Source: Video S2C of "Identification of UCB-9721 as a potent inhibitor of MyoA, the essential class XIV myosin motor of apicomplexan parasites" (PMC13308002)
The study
The authors screen small molecules for effects on TgMyoA, a class XIV myosin used in parasite motility, and use docking, mutated motors and compound analogues to examine how UCB-9721 interacts with it.

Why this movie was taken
It belongs to a set comparing wild-type TgMyoA with motors carrying a single amino-acid change (R249A or E275A) at residues in the modelled compound-binding pocket. This one should be E275A, apparently without compound. It is a cell-free in vitro motility assay: purified recombinant myosin is adsorbed to a glass surface and fluorescently labelled actin filaments (bright on dark) are placed on it. The myosin itself is not visible. Single greyscale panel, 640 by 480 pixels; no clock or scale bar is visible in the frames supplied, and frame interval and pixel size are not stated.

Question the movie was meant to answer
How do actin filaments behave on a surface coated with this mutant motor?

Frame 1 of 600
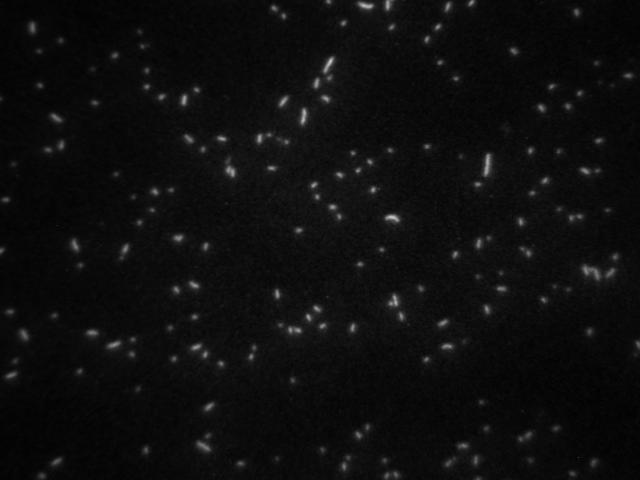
TgMyoA is the motor that drives *Toxoplasma* gliding and helps it invade host cells. In the parasite, light chains and partner proteins anchor it beneath the plasma membrane, where it pulls actin filaments coupled to surface adhesins rearward and so pushes the cell forward. This assay strips that down to motor and track: immobilised myosin heads, here probably carrying E275A, bind actin, perform a power stroke and release when ATP binds. Many heads taking turns should slide a filament along its own axis, with filament polarity setting the direction. The test is whether the altered pocket residue still permits that cycle without compound; a head that cannot bind would let filaments drift off, and one that cannot release would pin them.

At this moment numerous actin filaments lie sharply focused on the surface, so they are probably held there by myosin, although a single frame cannot separate active heads from inactive ones that merely tether. Most filaments are short, many little more than dots, with a few longer rods and one bent into an arc. Shearing during handling or by motors pulling against stuck heads could explain the short lengths. The arc might reflect a curved sliding path or uneven attachment; only later frames can show whether anything moves.

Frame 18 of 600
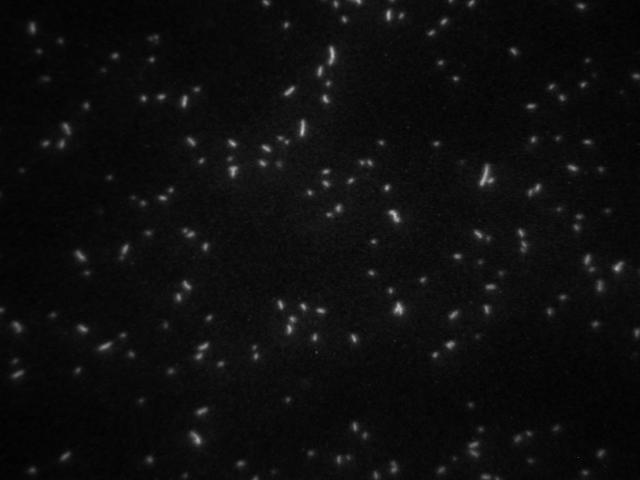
The mutant motors are working: about seven in ten of the filaments that can be followed glide lengthwise, so heads carrying what is probably E275A can still bind actin, stroke and release. Neighbouring rods travel in opposite directions, one advancing and bending at its front while another nearby moves the other way. That rules out bulk flow or stage drift and fits each filament's polarity setting its heading.

The arc-shaped filament does not join them. One arm swings round and the arc unrolls into a slanted, slightly S-shaped rod, but its middle hardly leaves its place, so something probably holds it while heads or thermal motion bend the rest.

A short filament crosses the leading tip of the longest rod and both carry on, so the encounter stops neither. Gliders cover about 0.4 of that rod's length in these 17 frames. Roughly a quarter of filaments stay put, perhaps held by inactive heads that bind but cannot release. One short filament vanishes partway through, probably detaching because so few heads can reach it at once. Without wild type alongside, this shows function, not normal speed.

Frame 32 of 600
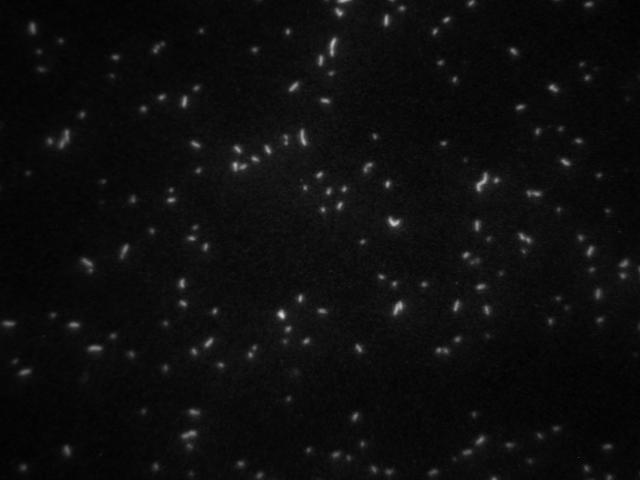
The mutant motors keep up steady gliding, with moving filaments advancing about a third of the longest rod's length in these 14 frames. Two of the longer rods continue in opposite directions, as expected if each filament's own polarity sets its course.

The curved filament bends the other way: from its slanted shape it closes into a U, the mirror of the arc it began as, while its middle shifts far less than the gliders travel. Both arms therefore swing about a place that stays put. Heads pushing actin against a local hold would buckle it first to one side and then the other; thermal flexing of a loosely held filament is the alternative. The longest rod now curves into a shallow S, and the short filament it met has moved clear, so they crossed without sticking.

Elsewhere two filaments meet end to end, briefly resemble one long filament, then overlap in a compact bright spot, which favours sliding past each other over annealing. Several rods and dots remain where they were, strengthening the case for tethering, though inactive myosin and non-specific sticking to glass remain indistinguishable here.

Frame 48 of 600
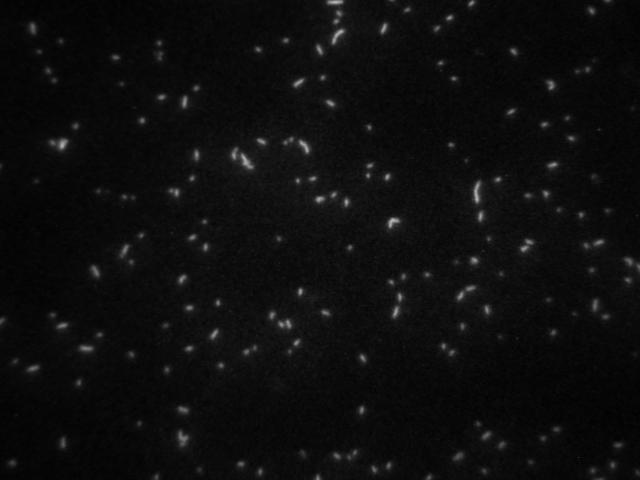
The mutant motors keep most actin gliding, and one of their gliders is now being caught. A rod that had been sliding straight since the first frame slows as its leading end stops at about frames 41 to 46, while its rear keeps closing in and its body begins to bow. Heads under the rear probably still push against something, such as a dead head, that has seized the front.

The U-shaped filament stays in place: it opens, straightens along the opposite slant and then hooks over into an arch. It is turning back toward the shape it had at the start, so its bends follow an order instead of wandering at random.

The compact bright spot resolves into separate short filaments, confirming that those filaments slid past each other without annealing. A thick rod nearby likewise draws out into two filaments lying end to end. Because their combined span grows, overlapping filaments gliding apart explain this better than severing. Some bright "rods" are thus more than one filament.

The longest filament swings from its S into a gentle arc as its body follows the front, while a short filament ahead of it glides toward it.

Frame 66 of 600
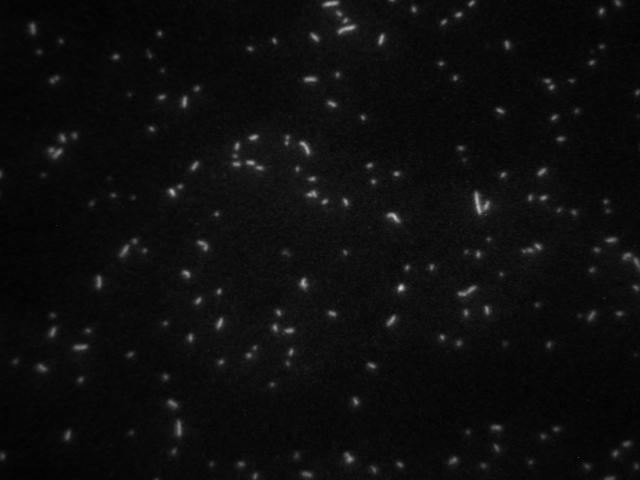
The mutant motors keep sliding filaments independently, even where their paths meet. The longest filament straightens while a short one, arriving head-on, passes its leading end and is now alongside it, splayed in a V. Neither stalls, so each is probably driven by the surface heads beneath it, with little friction between filaments.

The newly caught rod finishes stopping: with its front held, it bows into an arch around frames 52 to 57, as expected if heads under its rear still push. The opposite also happens. A short rod that had not moved since the first frame begins to glide at about frame 52, so a hold can let go.

The curved filament returns almost exactly to its opening arc at about frame 60 and starts through the same series of shapes again. An ordered cycle of nearly 60 frames points to active beating: heads bend the filament against a hold until it springs to the other side. In simulations, filaments pinned at one end over motors rotate or beat when motor force is enough to buckle them [PMC12056559].

Two other filaments close into a compact bright spot and then stretch out as a longer, kinked shape, more consistent with overlap and passing than with annealing.

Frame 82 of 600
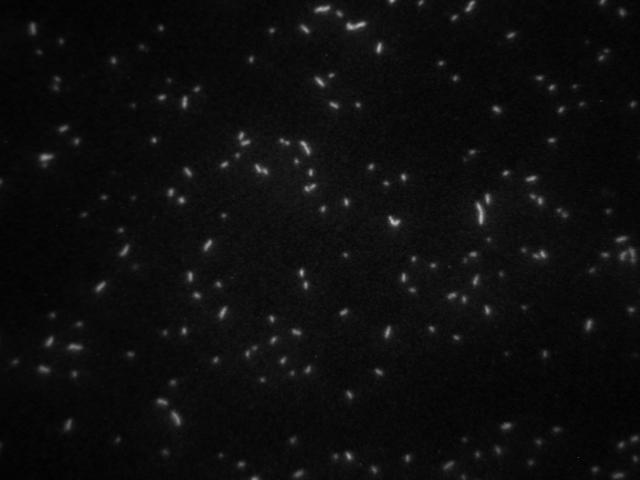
The mutant motors carry the head-on encounter through to separation: the short filament slides along the longest one and clears its rear, while the longest keeps advancing the other way, its front curving gently. Continued opposite travel at similar pace suggests that each filament is driven by the heads directly beneath it.

Two compact bright spots also open into pairs of short filaments, and the kinked shape separates into two filaments heading apart. That confirms it was an overlap, not annealed actin.

The curved filament runs through part of its cycle a second time: it straightens along its slant, then flips into a tight U, matching the shapes it showed nearly 60 frames ago, without leaving its place. Repeating the same order is hard to get from random tip motion and favours heads bending it against a hold, though this is a single filament.

Several rods of similar length stay put beside gliding neighbours, so length alone does not explain pinning; local tethers are likelier. One faint short filament disappears early on, probably released from the surface, although bleaching of so dim a filament is not excluded.

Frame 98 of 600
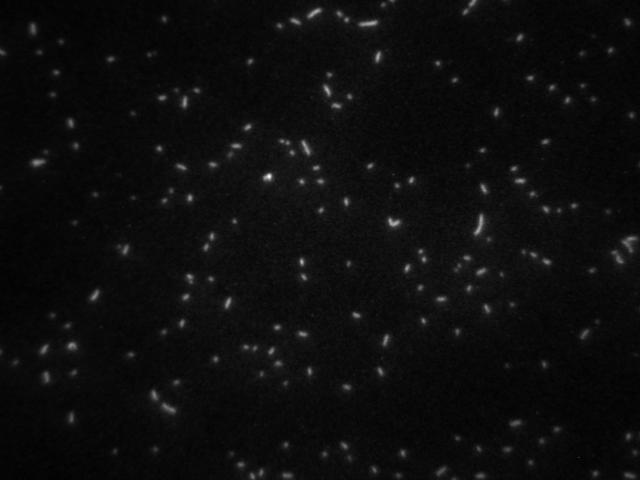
The mutant motors keep driving gliding at a pace that looks independent of filament length: several short filaments advance about as far as the longest one, whose front curves onto a new heading. Because the short filaments mostly stay on the surface, enough heads probably remain in reach to hand them on without a gap; a crowding agent in the buffer, if used, would also help retain them.

The curved filament has stopped cycling. It stays a U, its arms only becoming more even, so either the hold has tightened, perhaps at a second point, or too few heads now push to flip it back. The rod caught earlier has lost its bow and lies nearly straight, as if the push from its rear has eased.

Two neighbouring filaments converge into a compact bright spot, while another rod becomes two short pieces in line. Overlapping filaments could slide apart this way, but the pieces together are only slightly longer than the rod, so motor-driven breakage remains possible. Most pinned rods still do not move, yet one that had been still for the whole movie so far begins to shift in the last few frames.

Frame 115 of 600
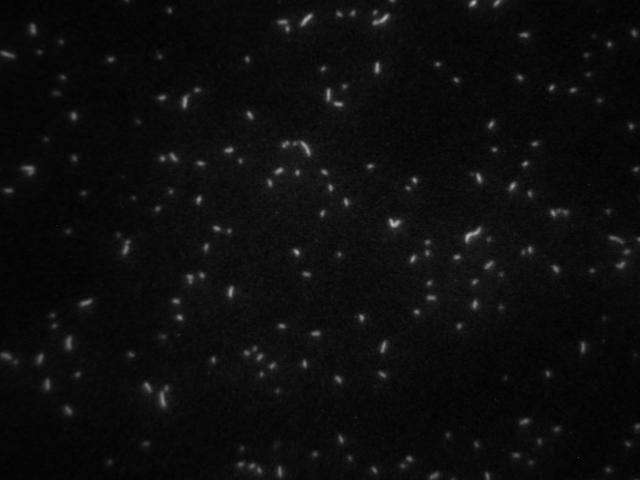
The mutant motors still drive gliding across most of the surface, while filaments keep changing between gliding and held. A rod that had travelled steadily along a curved path since the start stops abruptly at about frame 105 and then does not move; running onto a head that cannot release would do this. Meanwhile the rod freed near frame 96 glides off, turning as it goes. Pinning is thus an event that happens to working filaments and can reverse, not a fixed class of bad actin.

The U-shaped filament opens slightly into a V without leaving its place. The longest filament keeps advancing, turns its front one way and then begins to hook it back, passing through a shallow S as actin slides through each bend.

The compact bright spot opens into two filaments heading apart, another overlap resolving without annealing. The rod that became two pieces is less clear: one piece glides away while the other mostly pivots. Fragments of one filament would share polarity and should at first head the same way, and the small shifts do not rule that out, so breakage and overlap both remain possible.

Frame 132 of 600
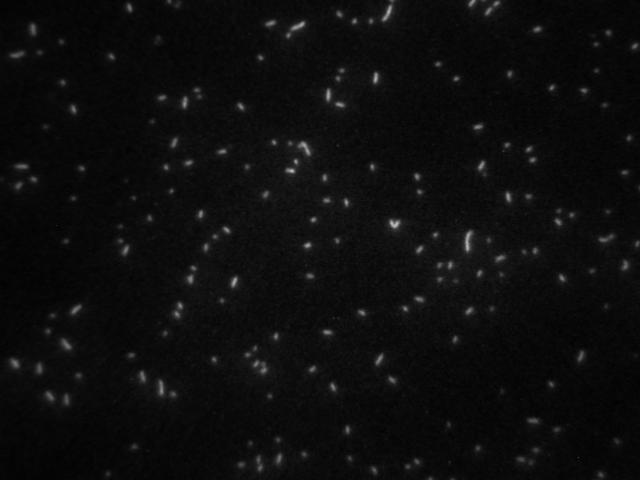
The mutant motors steer the longest filament through a turn of roughly a right angle. Its front hooks round first, the rear draws through the bend, and the filament ends almost straight on the new heading. It covers about half its length, matching earlier intervals, so this sharp turn costs it little.

The V-shaped filament remains stalled with its bend in place, while short filaments nearby still glide. Motors pushing behind a hold would tend to buckle actin, but short segments resist buckling strongly, so the few heads under each arm may be unable to bend it further or break it free. Holds at several points would look the same.

Elsewhere, a thick bright filament separates into a longer rod and a short one heading different ways, again favouring overlap. Beside one long-pinned, bent filament, short filaments move away from its end while it stays put, so motors within a filament's length of the hold still appear active.

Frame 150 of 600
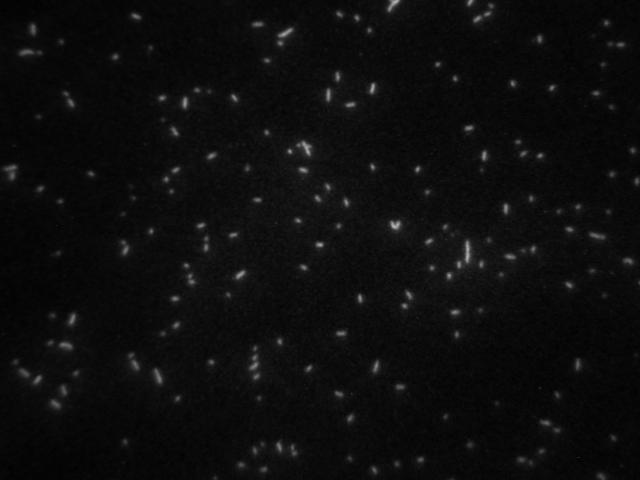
The mutant motors keep gliding steady: the longest filament pulls its slightly curved rear into line and runs straight, advancing just under half its length. Many filaments a half or a third as long cover a similar distance, strengthening the case that pace is set by how fast each head completes its cycle, not by how many heads pull. In other work TgMyoA is plus-end-directed, so the leading tip should be the actin pointed end, though nothing here marks polarity.

The V-shaped filament stays stalled and rounds slightly toward a U, a change small enough for thermal flexing alone. The caught, bent rod changes in two steps: its hook fades to a nearly straight rod about halfway through, then a short filament already waiting beside it lies across its tip. A partly free end probably swung into line before a neighbour made the new bend-like shape. The rod that stopped near frame 105 still has not moved, so that hold has lasted more than 40 frames.

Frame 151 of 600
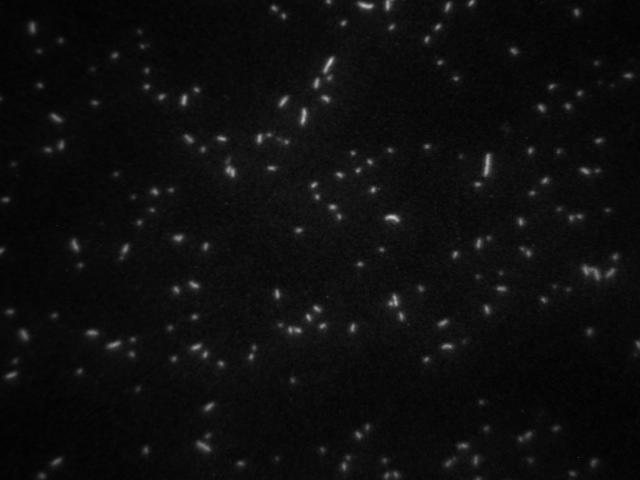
The motors did not rearrange this field in one frame step: the image is identical to the opening frame, so the recording has restarted exactly a quarter of the way through. The longest filament, which needed 16 frames or more to glide nearly half its length, is back about three and a half lengths away, and every other glider is back at its own start. The V-to-arc change should not be read as the curved filament escaping its hold.

Comparing the end of the run with its start still separates the populations. Active heads carried gliders far from their places, while a minority of filaments barely shifted. The curved filament changed shape but sits within about its own length. Some filaments belong to both groups: two rods that glide in the opening frames end the run held, and at least two rods held in the opening frames end it elsewhere. Further frames of a repeat add no independent evidence.

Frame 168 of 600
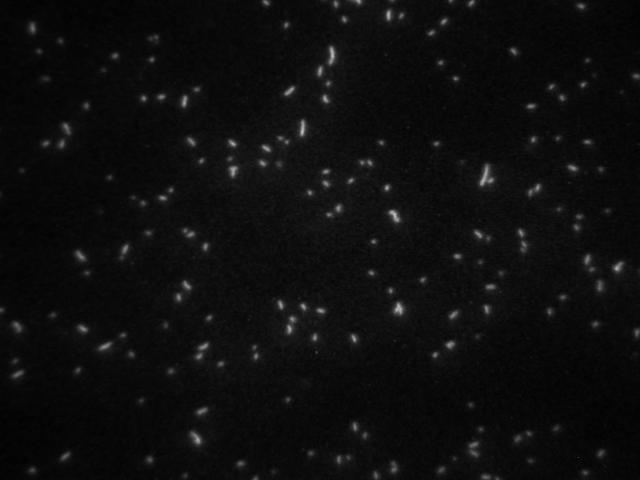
The mutant motors repeat the movie's opening sequence, as they must in a recording that has restarted. The longest filament again glides a bit under half its length while a short one crosses its leading tip. Two rods nearby head in opposite directions, one bending at its front, and the arc-shaped filament again unrolls onto a steeper slant without leaving its place. Thermally wandering tips caught by randomly placed heads would hardly reproduce those paths, so this adds no independent evidence.

A second look does sharpen two points. The short filament that vanishes keeps its brightness and then is gone within about three frames, which fits abrupt detachment from the surface better than gradual bleaching. Where filaments briefly line up as one long rod, a small piece separates backward as the rest compacts, so at least three filaments probably share that spot, although breakage is not excluded.

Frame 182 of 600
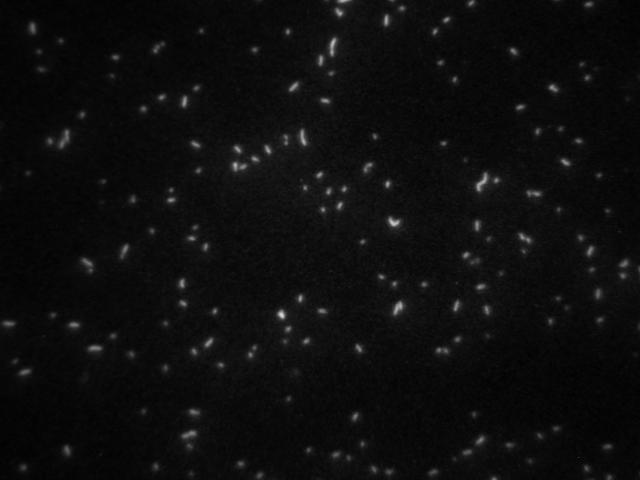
The mutant motors replay the sequence first seen around frames 18 to 32, as expected if the recording has restarted, so this is not independent support for function. The longest filament again glides into a shallow S, the arc again tightens into a U, and the filaments that line up end to end again collapse into a compact bright spot.

A second look does clarify two causes. The longest filament stays nearly straight while the short one draws clear, and most of its S forms over the last few frames. Lingering contact therefore seems an unlikely cause, and surface heads catching its tip off-axis is a better guess. The thick rod that later drew out into two filaments begins here as an inverted V whose arms close together. That supports overlap over severing, because its two parts are already distinguishable before they merge into one rod.

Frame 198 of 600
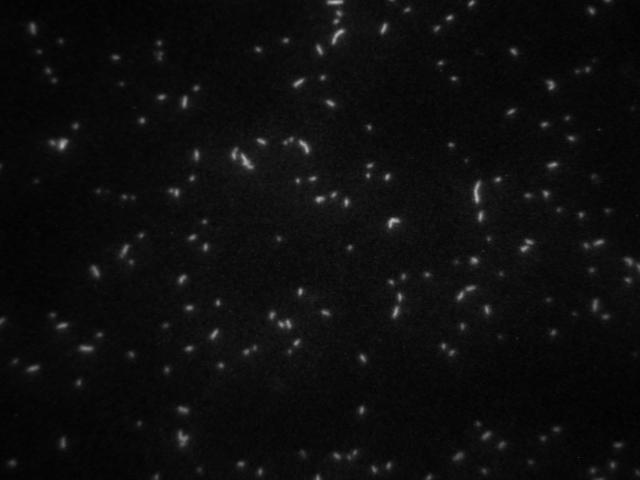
The mutant motors continue the replay of frames 32 to 48, so gliding here is the same evidence seen again, but the curved filament repays a second look. As the U opens, briefly forms an S and hooks the opposite way, one end finishes close to where it began, the other swings round and the centre shifts little, while the longest filament glides a bit under half its length. Local resistance is therefore already present, with active heads probably bending the filament against it; thermal motion of a loose end could contribute.

The rod being caught nearby shows how such a state may begin: its front halts while its rear still closes in, so its body starts to bow.

The compact bright spot starts opening within about three frames and soon separates into distinct filaments. The thick rod draws apart more slowly, its two parts shifting in opposite directions. Nearby, two other filaments approach end to end until they resemble one arc, another apparent bend made by separate filaments.

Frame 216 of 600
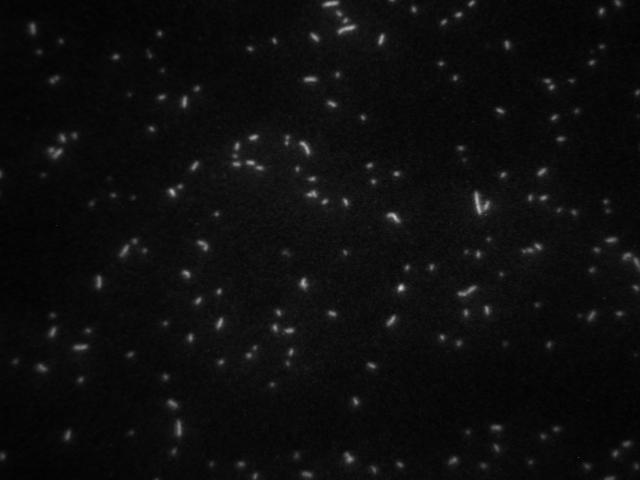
The mutant motors repeat frames 48 to 66, so this adds no independent support for gliding. In the curved filament, one end stays almost where it was while the other arm lifts and swings through an arch, so the hook becomes a shallow bend with little net travel and its opening shape returns. A hold with active heads bending the rest fits this ordered return better than thermal motion does, although where along the filament the hold lies cannot be resolved. The longest filament meanwhile again advances about half its length.

The two filaments resembling one arc brighten as they close together, peaking about halfway through, then dim as they stretch into a kinked shape. Summed label from overlapping actin would do this.

In the head-on encounter, the short filament splays outward around the time it reaches the longest one's front, so contact may deflect its tip slightly, although it still does not stop either filament.

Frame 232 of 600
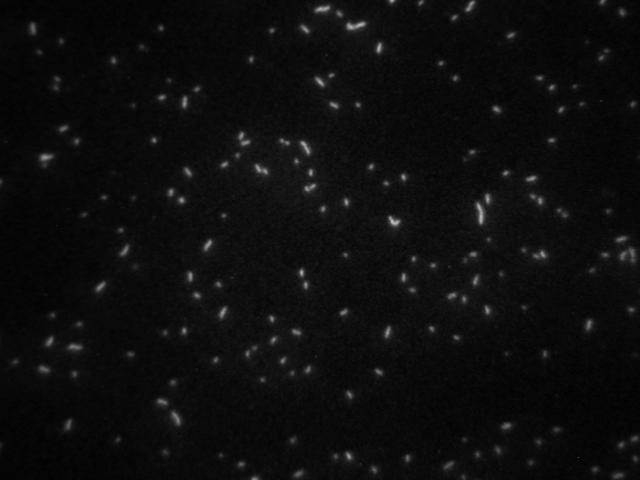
The mutant motors repeat frames 66 to 82, so their gliding gains no new support, but the flip of the curved filament is clearer. It straightens by about halfway, then curls the opposite way within roughly three frames, while both ends finish close to where they began and its middle crosses from one side to the other. A slow build-up followed by a quick snap is what a buckled filament would do when heads push it against a hold; because the same flip came nearly 60 frames earlier, thermal flexing alone is the weaker explanation.

The two compact spots open differently. One pair separates steadily; in the other, the filaments part quickly, then the gap shrinks slightly as the trailing one turns back toward its neighbour. That short filament may have made a tight turn or briefly diffused, since a motor should not reverse along a fixed polarity.

The faint filament disappears within about three frames. It was already dim, so release remains likely but bleaching is not excluded.

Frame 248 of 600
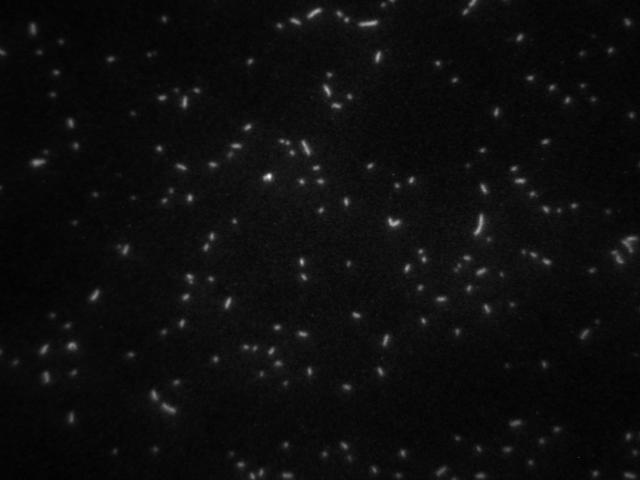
The mutant motors repeat frames 82 to 98, so the steady gliding counts once, but two filaments travelling in single file now refine the speed argument. The longer follows the shorter over a similar distance and their spacing barely changes. Their shared heading implies matching polarity, and equal pace at unequal length again fits speed set by each head's cycle.

The rod that becomes two pieces hardly moves for about the first half, then one piece advances while the other stays near its original position. Active heads pulling against a local hold could have snapped it; a glider leaving a tethered filament it overlapped would look much the same.

The two filaments forming the compact spot first meet in a kinked line, then shorten together mostly in the last five or so frames, as expected if they slide over each other. The U-shaped filament evens out its arms while its base stays put, consistent with motors or thermal motion bending it around a local hold.

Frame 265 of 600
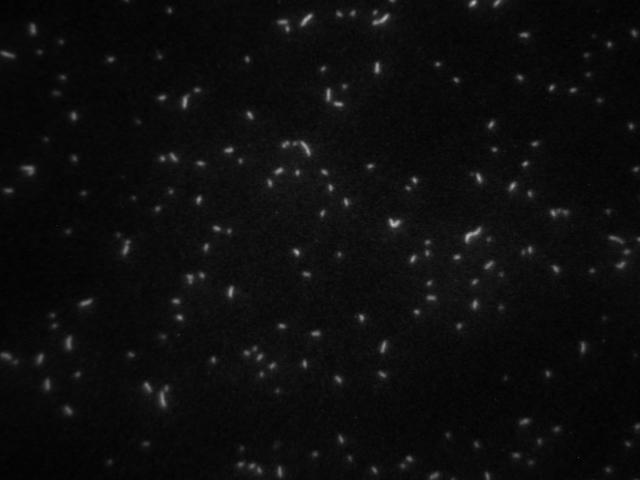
The mutant motors repeat frames 98 to 115, so the gliding counts once. The longest filament again turns its front and covers about half its length, while the U-shaped filament keeps its place. Its change to a V is small enough for thermal flexing alone.

The uneven pair that came from one rod shows more on a second look. One piece advances steadily, while the other holds still for about half the interval and then swivels almost in place. Swivelling suggests only one or a few heads grip it near a single point, unlike filaments pinned in both place and shape; breakage and overlap both remain possible.

The compact spot first draws out into a continuous curve and shows a gap only late, as expected if overlapping filaments slide apart until their ends part. Elsewhere a nearly straight, pinned rod looks hooked as a short filament reaches its end, supporting my suggestion that passing filaments create part of such bends, although its own tip also curves.

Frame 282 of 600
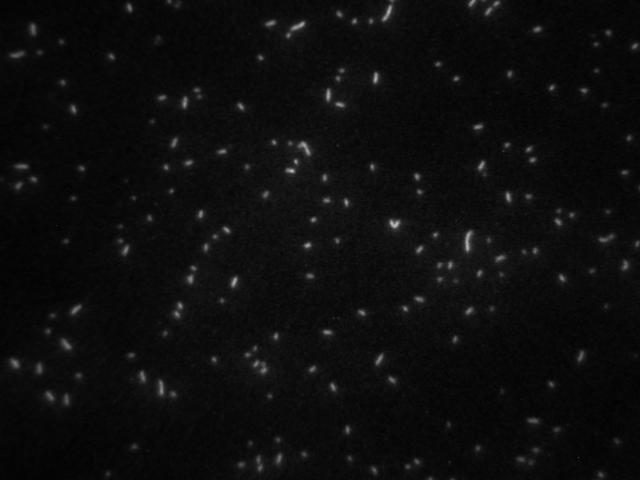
The mutant motors repeat frames 115 to 132, so the gliding counts once, but the longest filament's turn is worth a second look. Its front advances at nearly the same rate throughout, while the rear is drawn in by a similar distance, about half a length. The bend stays near one spot on the surface as actin slides through it, so it passes backward along the filament. This is what heads along a path would do if they hold the body to the course its tip has taken, and bending actin costs little speed.

The V-shaped filament, by contrast, keeps its bend and both arms without progress, so curvature alone does not explain its stall; a local hold remains likelier.

The pinned rod keeps a hooked tip as the short filament beside it draws clear. At least part of that bend therefore seems to be its own, probably a partly free end flexing or being pulled.

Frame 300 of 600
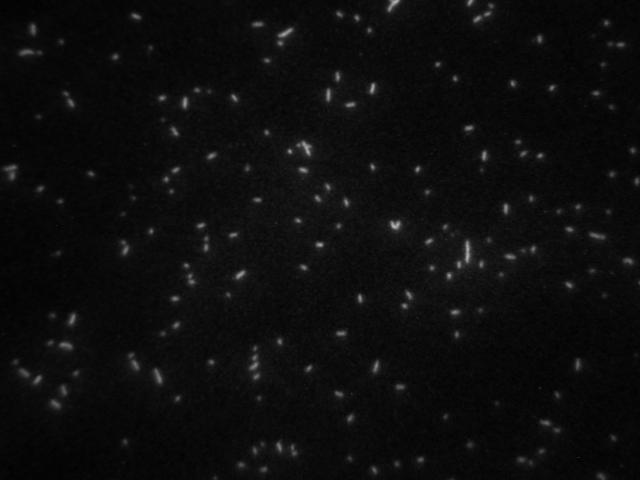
The mutant motors repeat frames 132 to 150, so the gliding counts once. The longest filament again covers just under half its length, but its rear falls into line within roughly the first half of the interval and the rest of the glide is straight, as expected if heads draw the body along the tip's path.

The caught, bent rod again loses its hook first and only near the end has a short filament lying across its tip, so its own free end and a passing neighbour each account for part of its apparent bending. The neighbour arrives and crosses while the rod stays put, which shows that the hold is local: motors within a filament's length of it still work.

The stalled V rounds within about three frames, then only flickers in shape. Thermal flexing is enough to explain that, so the rounding is not evidence that heads are still pushing on it.

